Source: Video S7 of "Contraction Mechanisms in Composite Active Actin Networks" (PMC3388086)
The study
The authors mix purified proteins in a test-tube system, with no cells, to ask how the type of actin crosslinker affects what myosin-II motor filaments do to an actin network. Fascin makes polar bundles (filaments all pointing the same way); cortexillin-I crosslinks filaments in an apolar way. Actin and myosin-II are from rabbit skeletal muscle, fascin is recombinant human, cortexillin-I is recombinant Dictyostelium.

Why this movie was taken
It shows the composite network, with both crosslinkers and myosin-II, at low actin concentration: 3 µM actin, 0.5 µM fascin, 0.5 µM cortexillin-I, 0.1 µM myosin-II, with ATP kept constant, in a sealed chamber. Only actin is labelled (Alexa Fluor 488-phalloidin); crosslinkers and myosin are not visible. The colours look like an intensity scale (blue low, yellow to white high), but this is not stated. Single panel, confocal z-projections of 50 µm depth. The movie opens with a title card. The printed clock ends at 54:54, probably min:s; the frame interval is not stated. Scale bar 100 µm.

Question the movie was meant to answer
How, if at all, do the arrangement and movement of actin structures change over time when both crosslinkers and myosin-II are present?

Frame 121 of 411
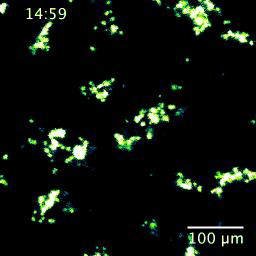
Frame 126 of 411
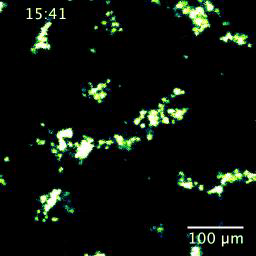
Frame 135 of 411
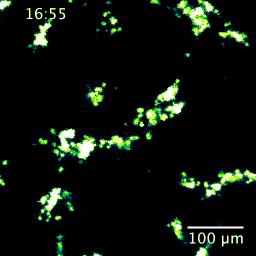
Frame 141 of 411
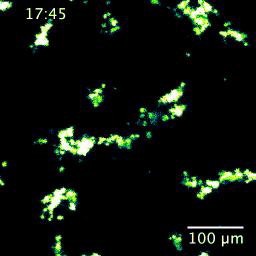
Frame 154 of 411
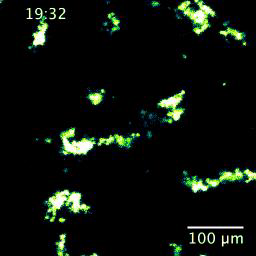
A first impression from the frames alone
A long actin line surfaces at two distant places at once, then fades in its middle while its ends hold. Seen: between about 15:24 and 15:41 a row of foci appears beside the tuft, and at nearly the same time an arm brightens beyond the arc. With the arc and loose foci they form an almost collinear structure of roughly 250 µm (from the scale bar), with a gap near the arc. From about 16:38, and sharply near 17:40, the loose foci in the middle fade in place. The arc stays put, and the dense pair moves away by several micrometres and then back. Inference: these may be parts of one strand lying mostly outside the imaged depth, pulled straight into it by tension and later sinking or parting in the middle. New assembly within seconds is unlikely with so little actin visible nearby. A snapped taut strand should make its ends recoil, and they barely do, so sinking or slow yielding fits better than rupture. Flow in depth could imitate all of this.

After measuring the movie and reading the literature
Actin clumps jolt, spring back and fade
In one movie of actin, two crosslinkers and myosin, a line of clumps formed as one end jolted sideways, and two minutes later one group at the other end was dragged about 10 µm and sprang back while its middle faded with its pattern intact; a link between the distant ends is not established.

Myosin-II loads crosslinked actin until links slip, so clusters run and stall. The first reader saw a 250 µm line of foci surface at two distant places, then fade in the middle, and proposed one taut strand rising into the slab and later sinking or yielding.

First, the limits. The file is a projection, so depth was not tested, and there are no beads. A link between the two ends was tested and not established: left and east groups are not significantly coupled (p 0.077 and 0.26), and 15 of 63 windows in this movie contain movers at least 150 µm apart. A whole-movie synchrony excess exists, but it is highest in the cortexillin movie, so it does not support linkage here. Each event occurs once.

What is seen is still clear. A row of foci beside the tuft goes from nothing to nearly full brightness between frames 123 and 125, and the eastern arms step up in the same one or two frames. Yet those arms had begun 40-60 s earlier and step several times. The left group meanwhile slides 11-15 µm towards a nearly still arc; it supplies four of the five peaks, of 17, that move at least 5 µm. So this is a sideways slip with actin entering view, not simply a rising line.

The fading is more than fading in place. From frame 134 to 138 the dense pair and loose foci are carried 5-11 µm up and left. From 139 to 142 they return to near or beyond their start. The loose foci dim on the way, keep their arrangement, and leave faint residues at fixed places. They did not merge into the pair; loss from the slab is the best inference. The ends do recoil, contrary to the first reader, but across the line. A lower-left cluster over 200 µm away jumps in the same frames (5 of 15 peaks moved in all), which may be chance.

Still, steady clusters elsewhere exclude a stage or focus jump. The single-strand reading is unlikely, because its parts move in different directions and at different times. Independent or linked slips of clusters reaching beyond the slab fit best.

The source paper reports stop-and-go motion, arms between clusters, depth changes in composite trajectories, and out-of-stack disappearance in another movie, but not this event. The group's 2011 paper already reports distant structures starting and stopping together in fascin networks. What remains is one clear out-and-back movement in a composite network: a small new case of a known kind. Z-stacks and tracer beads would decide it.

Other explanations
1. Independent slips that happen to coincide: about 20%. For: 15 of 63 windows, all within f112-140, already hold distant movers; the eastern arms step about four times in 20 frames; left-east coupling not significant. Against: f124 and f140-141 are the busiest frames of 110-210. This rival does not contradict the slip account; it removes only the shared cause.
2. One taut strand pulled straight into the slab, later sinking or parting (first reader): about 8%. For: collinearity, shared step. Against: left end slides 11-15 µm while the arc stays; eastern arms start 40-60 s earlier; east end returns across the line; row and arc persist.
3. Local flow in depth: about 8%. For: neighbouring objects share direction. Against: arc and right strand nearly still beside objects moving 8-15 µm. Needs beads.
4. Fusion: about 3%. Into the pair: against, as foci dim in their own positions. With out-of-slab clusters: cannot be separated from sinking; the paper offers this for Video S3.
5. Stage/focus jump, bleaching, splice, or new assembly: about 1% together.

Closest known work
PMC3162599 (Köhler, Schaller, Bausch 2011), opened: actin/fascin/myosin-II structures hundreds of microns apart start and stop almost together for about 30 s, attributed to unseen connectivity and forced crosslink unbinding. Same: stop-and-go, possible distant joint onset, time and length scale. Differs: fascin only, 1 µM actin, joint motion rare at high ATP, measured by velocity correlation; no spring-back or loss from the slab in the passages read.
PMC3388086 (source), opened: stop-and-go, arms, out-of-stack disappearance.
Left as new: only the description of one group's out-and-back movement with loss of its foci from view in the composite network. PMC6251913 and PMC9119625 were search results, not opened.

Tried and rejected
- Claim that distant ends jolt together because they are linked: withdrawn. Named-cluster tests: tuft-loose r 0.11 p 0.26; tuft-NE r 0.23 p 0.077; tuft-lower-left r 0.10 p 0.29; lower-left-NE p 0.038; lower-left-E p 0.038; lower-left-loose p 0.026; six pairs uncorrected, short series with a floor of about 0.04 for NE and E.
- Whole-movie synchrony excess at >=60 px over local shifts: ratio about 1.2 in S7 and S5 and 1.6-1.7 in S3. Because the cortexillin movie, with little visible coupling, gives the highest ratio, it may reflect frame-wide noise and is not evidence for links.
- First null: inflated by slowing activity.
- Global drift, focus jump, splice: rejected.
- Appearance detector fires on sliding objects too.
- Spring-back is not crosslinker-specific on this evidence.
- Fusion of foci into the pair: rejected.
- Axial recoil of a snapped strand: the return is mostly across the line (inference).

